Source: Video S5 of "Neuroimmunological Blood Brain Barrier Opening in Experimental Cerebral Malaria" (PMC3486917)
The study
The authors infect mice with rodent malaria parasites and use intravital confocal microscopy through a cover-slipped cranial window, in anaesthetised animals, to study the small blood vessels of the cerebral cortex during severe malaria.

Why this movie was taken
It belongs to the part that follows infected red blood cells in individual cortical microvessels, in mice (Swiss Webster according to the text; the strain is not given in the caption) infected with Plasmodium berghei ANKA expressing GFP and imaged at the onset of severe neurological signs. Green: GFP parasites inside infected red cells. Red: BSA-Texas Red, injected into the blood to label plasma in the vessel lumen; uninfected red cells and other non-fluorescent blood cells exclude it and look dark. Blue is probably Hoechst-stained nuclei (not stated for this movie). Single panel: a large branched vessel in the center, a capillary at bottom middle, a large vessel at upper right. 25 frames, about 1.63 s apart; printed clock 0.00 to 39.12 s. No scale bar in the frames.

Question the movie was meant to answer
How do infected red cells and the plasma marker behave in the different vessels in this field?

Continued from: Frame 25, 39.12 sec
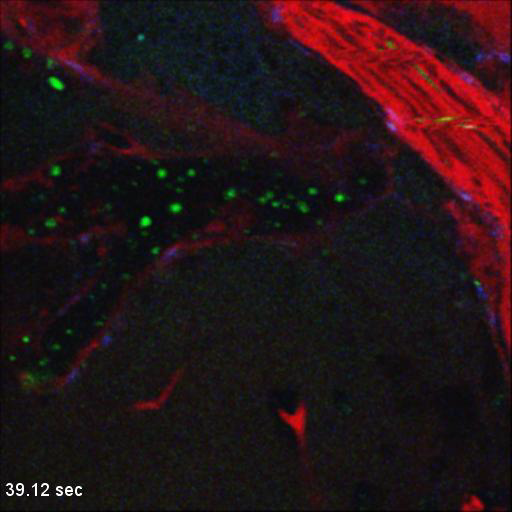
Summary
The cortical circulation here divides into flowing and stalled vessels that persist side by side from 0.00 to 39.12 s. In the large vessel, BSA-Texas Red plasma carries uninfected cells as dark streaks, and its set of infected cells changes from frame to frame. Streak length fluctuates throughout, so brief short-streak frames are not distinct slowdowns. Scan-aligned bands recur mostly 0.20-0.25 s apart, if scanning fills the frame interval; this fits an anaesthetised mouse heartbeat of about 280 per minute (235-285 in PMC8222234), with some beats missed. In the central branched vessel, dozens of infected cells were already halted at 0.00 s, in mid-lumen as well as beside the wall, and labelled plasma never refilled the lumen. Adhesion alone therefore seems insufficient; a packed column with little driving pressure is more likely. Trunk cells stay within a small fraction of a cell width, but cells in the descending branch creep away from the trunk, rocking as they go: by nearly half a large parasite's width at the mouth, and by one to two small parasite widths beyond it. The capillary forks around a dark profile that is probably tissue, not a plug; its flickering second arm partly reflects tissue movement. How the arrest began was not seen.

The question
The movie answers clearly for the two larger vessels and partly for the capillary. In the large vessel, plasma fills the lumen and infected cells pass through, shown by their replacement in 0.00, 13.04, 24.45, 30.97 and 39.12 s. In the central vessel the same frames show trunk parasites staying in place and plasma marker largely absent from the lumen, so stasis is well supported, although unlabelled cells cannot be tracked. The capillary contains plasma but no clear GFP parasite, and no dark cells cross its main column in any frame; a flowing capillary filmed in the same study shows dark cells passing in every frame. It is therefore probably not carrying red cells normally, though slow plasma flow cannot be excluded. The cause of the arrest remains unanswered. In other work on this infection, adherent leukocytes narrowed postcapillary venules and impaired outflow (PMC4222339), so a downstream obstruction outside the field is one candidate.

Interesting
First, the stalled cells are not rigid in position. Branch parasites advance, slip partly back near 26 s and again near 31 s, then step forward at 34.23 s, while the walls barely move; overall they creep roughly a thousand times more slowly than the neighbouring blood. Beside the branch's far end, one spot of a pair of GFP spots drifts about one and a half small parasite widths and merges with the other, in the opposite direction. I am confident of the movement; weak pressure is a guess, which longer volume imaging with labelled red cells would test.

Second, an oval GFP body and a short row of spots at upper left stay fixed, apart from the dense central column. They may be infected cells adhering to endothelium, or parasite material inside phagocytes. Their immobility is clear, their location uncertain; endothelial and leukocyte labels in a depth stack would decide.

Third, faint plasma marker surrounds a lumen that nearly lacks it, and does not increase or spread in 39 s. It might be earlier albumin leakage, perivascular or endothelial uptake, or a thin plasma layer. I am unsure; a second, later-injected tracer with basement-membrane labelling could distinguish these.

